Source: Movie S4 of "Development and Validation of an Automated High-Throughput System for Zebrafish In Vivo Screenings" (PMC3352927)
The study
The authors build a robotic platform that dispenses live zebrafish embryos into 96-well plates, adds compounds, films them and analyses the images. One of its two assays tests compounds for effects on the heart.

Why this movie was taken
It is one of a set of example heart recordings from untreated and drug-treated embryos. This embryo was treated with 10 µM cisapride, a drug chosen as a known inducer of QT prolongation in humans. The transgenic line expresses copGFP under the heart-muscle promoter Cmlc2, so green marks the heart muscle; it reports position and shape, not calcium or voltage. In the standard protocol, embryos at 48 hpf are incubated with compound for 3 h at 28.5 °C and filmed unanaesthetised at about 27.5 °C with a 10× objective, cropped to the heart. Single panel; 512 frames at a stated 30 frames per second (about 17 s), though only about 255 frames in the file are distinct. No printed clock or scale bar.

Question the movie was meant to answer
How does the heart move in an embryo exposed to this dose of cisapride, in rate, in rhythm and in each part of the heart?

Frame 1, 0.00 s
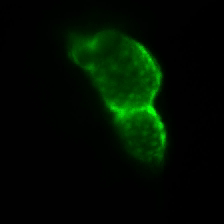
This is the two-chambered heart of a roughly two-day-old embryo, and Cmlc2-driven copGFP outlines its muscle wall. Blood normally enters the atrium from the venous pole, crosses the atrioventricular canal and leaves the ventricle through the outflow tract. A pacemaker at the venous end fires first. Excitation sweeps the atrium, slows at the canal so the ventricle can fill, then triggers ventricular contraction, giving one ventricular beat per atrial beat.

Cisapride blocks the hERG potassium channel, whose zebrafish counterpart helps repolarise heart muscle. Slower repolarisation lengthens the refractory period. In other zebrafish work, such blockers slow the heart and can cause 2:1 block, with the ventricle answering only every second atrial beat. Since copGFP shows only wall position, any electrical change must be inferred from motion.

Here a large chamber, with a short, pinched extension at its far end, joins a smaller one through a narrow waist. The muscle there is bright, probably because the infolded walls are seen edge-on at the canal. The large chamber is broad and rounded, so it is probably relaxed and full; the smaller one's phase is uncertain. The far extension could be outflow tract or inflow, so contraction order should help identify the chambers. Rate and rhythm cannot be judged from one frame.

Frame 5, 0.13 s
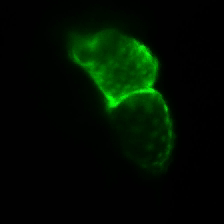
The two chambers trade volume within about a tenth of a second: one contracts as the other relaxes and fills. The chamber with the pinched extension shortens, and its junction with the other chamber is drawn toward it. The lower chamber, small and bright at the start and so evidently contracted then, swells to similar size. Its wall thins and its copGFP dims, as expected when the same muscle is stretched over a larger surface. Most of this happens by 0.10 s, with little further change by 0.13 s.

I favour ventricular systole with atrial filling: the swelling chamber's thin, sparse wall looks atrial, which would make the extension the outflow tract. A shortening ventricle would pull the canal toward itself and help stretch the relaxing atrium. The reverse, an atrium emptying into a ventricle, remains possible, because blood flow is not visible. The delay before each chamber's next contraction should discriminate. Rate and conduction ratio are still unknown.

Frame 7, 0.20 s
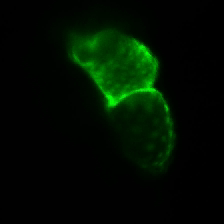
The heart has reached a near-standstill in its cycle. The upper chamber, which I take to be the ventricle, stays shortened with its copGFP still concentrated in the wall, and the lower chamber stays distended and thin-walled. The canal keeps its arched position, drawn toward the upper chamber. At most, the lower chamber's outer wall bulges slightly further, hinting that filling is tapering off rather than stopping abruptly.

If the chamber identities are right, ventricular muscle is holding its tension while the atrium waits, full, for the next pacemaker impulse. Ventricular action potentials have a plateau that sustains calcium entry and contraction, and hERG block would lengthen it. However, a hold of about 0.1 s is too short to attribute to cisapride, since untreated ventricles also stay contracted briefly. How long this lasts, and which chamber moves first, will tell more about repolarisation and conduction.

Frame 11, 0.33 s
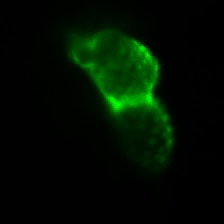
The hold ends and the chambers exchange volume again, in the opposite direction. Both stay almost still until about 0.27 s. The canal edge begins to give by 0.30 s, and most of the shift follows within one frame interval. The lower chamber shrinks mainly at its canal end, and its outer wall becomes more beaded, as if muscle cells were bunching while they shorten. The upper chamber lengthens as the arched canal flattens and moves away from it. The broad canal band is probably partly motion blur, so it need not mean thicker muscle.

I read this as early atrial systole filling a relaxing ventricle, triggered by a new pacemaker impulse. Which chamber moved first is not resolved, so atrial push and ventricular release may overlap. The shortened state lasted roughly 0.2 s, but without an untreated comparison that cannot be called hERG-related prolongation. The delay to the upper chamber's next contraction remains the key test of chamber identity and conduction.

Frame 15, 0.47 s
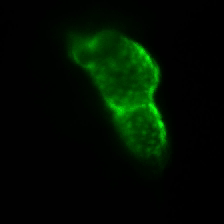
The atrium, as I read it, completes its contraction and then stays shortened, while the ventricle remains filled. The lower chamber shrinks mostly by 0.37 s, with a little more shortening by 0.40 s. Its outer wall then looks thicker and brighter, and cells across its face crowd closer, as expected when the same copGFP-filled muscle covers a smaller surface. The canal is now a thin, sharp edge drawn toward the atrium, supporting motion blur as the cause of the earlier broad band.

From 0.40 to 0.47 s neither chamber clearly moves. The heart again resembles the first frame, just before the upper chamber contracted. If the impulse is crossing the canal, its slow conduction would explain this pause. The upper chamber has not answered about 0.15 s after the lower one began, but its previous contraction preceded the lower chamber's by roughly 0.25 s, so neither chamber order is excluded. One wait cannot distinguish ordinary delay from cisapride-induced block.

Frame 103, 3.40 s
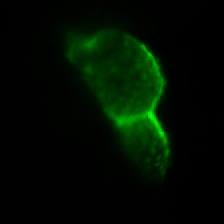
The ventricle fills more over the first few beats and then settles into a larger stroke. Its filled outline is about 10% larger at 0.93 s than at 0.40 s and roughly 20% larger from about 1.9 s onward, while its shortened outline barely changes. The beats therefore differ in filling, not in where ventricular shortening ends. The atrium also closes down further in the fuller beats, so it probably delivers more blood, although flow is not visible. The broad ventricle at 3.40 s belongs to this fuller run; the smaller one at 0.47 s was a less-filled beat.

The heart keeps one contraction of each chamber per beat, with no 2:1 block. Six refills between 0.33 and 3.25 s give a cycle of about 0.49 s, or 123 beats/min at the stated frame rate. The study's untreated embryo beats at about 158/min on the same time base, so this heart is slower than that animal, but one control cannot assign the difference to cisapride.

The lower chamber shortens at about 3.25 s and the upper follows within about 0.2 s; the opposite interval is nearer 0.3 s, supporting lower as atrium and upper as ventricle. The atrium's far end brightens and rounds while the canal is still moving at 3.27 s, as expected if contraction starts at the venous end. The ventricle is short from 3.00 to 3.23 s, about half the cycle.

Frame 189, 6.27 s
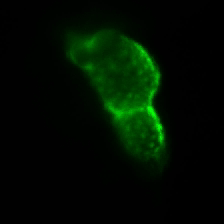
Ventricular filling drops abruptly in this interval while the rhythm continues. The fuller strokes persist through the beat at 4.8 s; from 5.27 s the filled ventricle's outline is about 10–15% smaller and the canal travels less far toward the atrium. The shortened ventricle is almost unchanged, so the loss is in filling. The outline now shrinks by only about 14–16% per beat, against about 26% before. The atrium also closes down less, so either it pushes less blood or the ventricle accepts less, for example because it relaxes less completely. The walls alone cannot separate these.

The heart still makes one contraction per chamber in a cycle of 0.47–0.49 s, with no dropped ventricular beat. The ventricle shortens soon after 5.80 s, is short by 5.87 s and stays so until 6.10 s, about half the cycle as before. The atrium then empties within about 0.1 s. That repeat argues against progressive lengthening of contraction or failing conduction, though mild, steady hERG block could still be present.

The ventricle and canal barely move between 6.20 and 6.27 s, when the atrium has emptied and the impulse may still be crossing to the ventricle.

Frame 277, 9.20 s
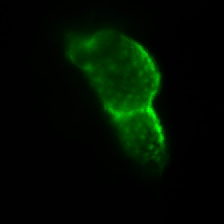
The heart remains in a steady 1:1 rhythm, but its filling still varies from beat to beat. The ventricle fills somewhat more in the two beats peaking near 6.8 and 7.2 s, less again from 7.7 to 8.7 s, and slightly more by 9.17 s. The shortened ventricle returns to nearly the same outline each time, so contraction is not weakening progressively. The similar outlines at 6.27 and 9.20 s are two low-to-moderate filling beats rather than evidence of a constant stroke.

The ventricle is shortened from about 8.80 to 9.03 s, roughly half the beat. Six refills from 6.14 to 9.06 s give a cycle of 0.49 s, and the intervals between them are nearly even, so the filling changes are not explained by skipped beats or pauses.

At 8.73 s the atrium already looks looser and dimmer while the blurred canal has barely shifted, so atrial relaxation probably begins around or just before ventricular contraction; the canal's later pull would then complete the filling. After the atrium empties near 9.07 s, the ventricle stays filled through 9.20 s, consistent with normal atrioventricular delay. Cisapride may prolong repolarisation without blocking beats, but wall motion alone cannot show that.

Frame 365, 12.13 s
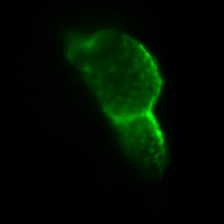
The ventricle recovers larger filling over this interval, while the heart keeps beating regularly at one contraction per chamber. Its filled outline jumps up at 9.67 s, dips at about 10.2 s, then grows to its largest of the interval at 11.63 s, about 14% above that at 9.17 s. The beat at 12.1 s fills somewhat less again. The shortened ventricle changes by only about 2%, so the larger stroke comes from filling. As the atrium also closes down further in the fuller beats, atrial delivery and ventricular filling rise together, but which leads is not visible.

The ventricle is mostly shortened by 11.73 s, holds until 11.97 s, then refills. This hold again ends about 2.93 s after the last, six beats of 0.49 s, or about 123 beats/min at the stated frame rate.

At 12.00 s the atrium's far end is brighter and more rounded while the canal is mid-shift. This suggests contraction starts away from the canal, as expected from a venous pacemaker, and strengthens the chamber identities. The atrium then narrows, and by 12.13 s its far end is already lengthening while the canal stays in place, so atrial relaxation is probably beginning before the ventricle contracts. Cisapride's steady exposure has produced no visible progressive failure.

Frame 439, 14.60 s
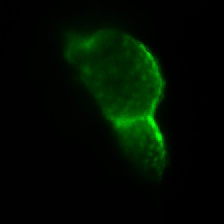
The heart is still in steady 1:1 rhythm near the end of the recording, and the ventricle now keeps its larger filling from beat to beat. Its outline shrinks by about 24–27% in every beat after 12.5 s, with no return here of the small strokes seen between 5 and 9 s. The ventricle shortens by 14.20 s, tightens slightly more, then holds until 14.43 s, again about half the beat. That release comes about 2.5 s after the last, matching five beats of 0.49 s, so the pacemaker remains regular near 123 beats/min at the stated frame rate.

The atrium's far end again brightens and rounds while the canal is still mid-shift at 14.47 s, repeating the sign that contraction begins away from the canal. Between 14.53 and 14.60 s the atrium narrows and its far end starts to lengthen, while the canal stays where it was. The far end probably relaxes first, as it contracted first.

Neither chamber is visibly failing. Cisapride may still prolong repolarisation, but neither the rate nor the long ventricular hold can be attributed to hERG block from this embryo alone.

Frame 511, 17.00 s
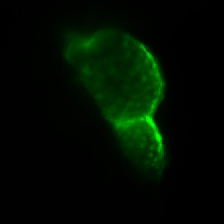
The heart finishes the recording still conducting 1:1, and at 17.00 s it is back at filled ventricle and contracted atrium, much as at 14.60 s. Filling dips briefly in the two beats near 15.5 and 16.0 s, by up to about 6%, then recovers by 16.5 s; the shortened ventricle stays the same size. The ventricle shortens quickly between 16.53 and 16.67 s, and its canal edge creeps a little further until about 16.83 s, so muscle is probably still shortening slightly rather than only holding. The canal just begins to give at 16.87 s, and most refilling is over by 16.93 s as the atrium empties.

That release comes about 2.4 to 2.5 s after the last, again five beats of about 0.49 s. The atrium's far end again rounds and brightens before the chamber narrows, and the canal then stays drawn toward the atrium without recoil.

At this cisapride dose, this heart shows a regular rhythm near 123 beats/min at the stated frame rate and no 2:1 block, with every refill followed by one ventricular contraction. Its strokes are not uniform: the ventricular outline has shrunk by as little as 13% and as much as 27% per beat, because filling varied. Subtle hERG-related prolongation would need more untreated hearts or a voltage recording to detect.

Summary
In this two-chambered heart, an impulse from the venous end probably makes the atrium contract and fill the ventricle, then slows at the atrioventricular canal before the ventricle contracts. Cmlc2-driven copGFP shows this as wall movement only. I identified the lower chamber as atrium because it has the thin, sparse wall, contraction starts at its far end, and the ventricle follows it by about 0.2 s, while the reverse interval is nearer 0.3 s.

In the first beat the ventricle shortens by about 0.10 s, stays short until about 0.30 s, then refills as the atrium empties. The canal repeats this about 35 times at near-even intervals averaging 0.49 s, without a dropped beat.

Filling is not constant. It is small in the first beat, rises over the next two and stays large until about 4.8 s. It then drops within one beat and stays smaller until about 9.2 s, recovers unevenly, and is large again from about 11 s, to about the same level as early on. The shortened ventricle keeps nearly the same outline throughout. No progressive failure appeared.

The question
Rate. About 123 beats/min at the stated frame rate. The untreated embryo filmed in the same study beats at about 158/min on the same time base, and other untreated embryos at 48 hpf averaged 137 ± 8/min [PMC13262856]. This heart is therefore slower than that control, which fits hERG block, but one embryo of each kind cannot prove it.

Rhythm. Regular, with every cycle conducted 1:1; intervals stay between about 0.46 and 0.52 s. Other work finds 2:1 block with hERG blockers at higher concentrations [PMC7844309], and the same study's terfenadine-treated embryo shows it: its ventricle contracts on every second atrial beat. It does not occur here.

Atrium. It empties within about 0.1 s, and its outline shrinks by roughly 40%.

Ventricle. It stays near its shortest for about half the cycle (for example 5.87–6.10 s). Measured at half of its movement, it is shortened for about 0.32 s, against about 0.22 s in the untreated heart, but these are similar fractions of their cycles (about 65% and 58%) and the hearts are seen from different sides. Its outline shrinks by only 13–27% per beat, depending on filling. QT-like prolongation is not measurable here.

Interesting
Filling varies while rate stays steady. The filled ventricle's outline changes by about a fifth over several seconds, without a matching change in beat interval. The shortened ventricle and relaxed atrium hardly change size, and the atrium closes down less in the small beats, so a real change in blood transfer is more likely than tilt or focus. The untreated heart's wall signal repeats almost identically from beat to beat. Venous return, atrial force or incomplete ventricular relaxation could be responsible. I am confident of the change, less of its cause. Volumetric imaging with labelled blood cells, with and without cisapride, would test it.

Ventricular filling is abrupt and coincides with atrial emptying. Late shortening slows, then the canal descends suddenly, with little gradual filling beforehand. The untreated heart also refills abruptly as its atrium contracts, so this is probably normal at this stage rather than a drug effect. Ventricular filling may depend heavily on the atrium, and prolonged repolarisation might increase that dependence. Fast imaging of blood flow and voltage could test this.

Atrial contraction seems to start away from the canal. The far end rounds and brightens while the canal is mid-shift at 3.27, 12.00 and 14.47 s, and the untreated atrium also brightens first away from its canal. This fits a venous pacemaker, but out-of-plane movement could mimic it; confidence is moderate. The sign is less clear in the less-filled beats, where blur and sampling phase may hide it. Optical voltage mapping could locate the origin and measure conduction under different doses.

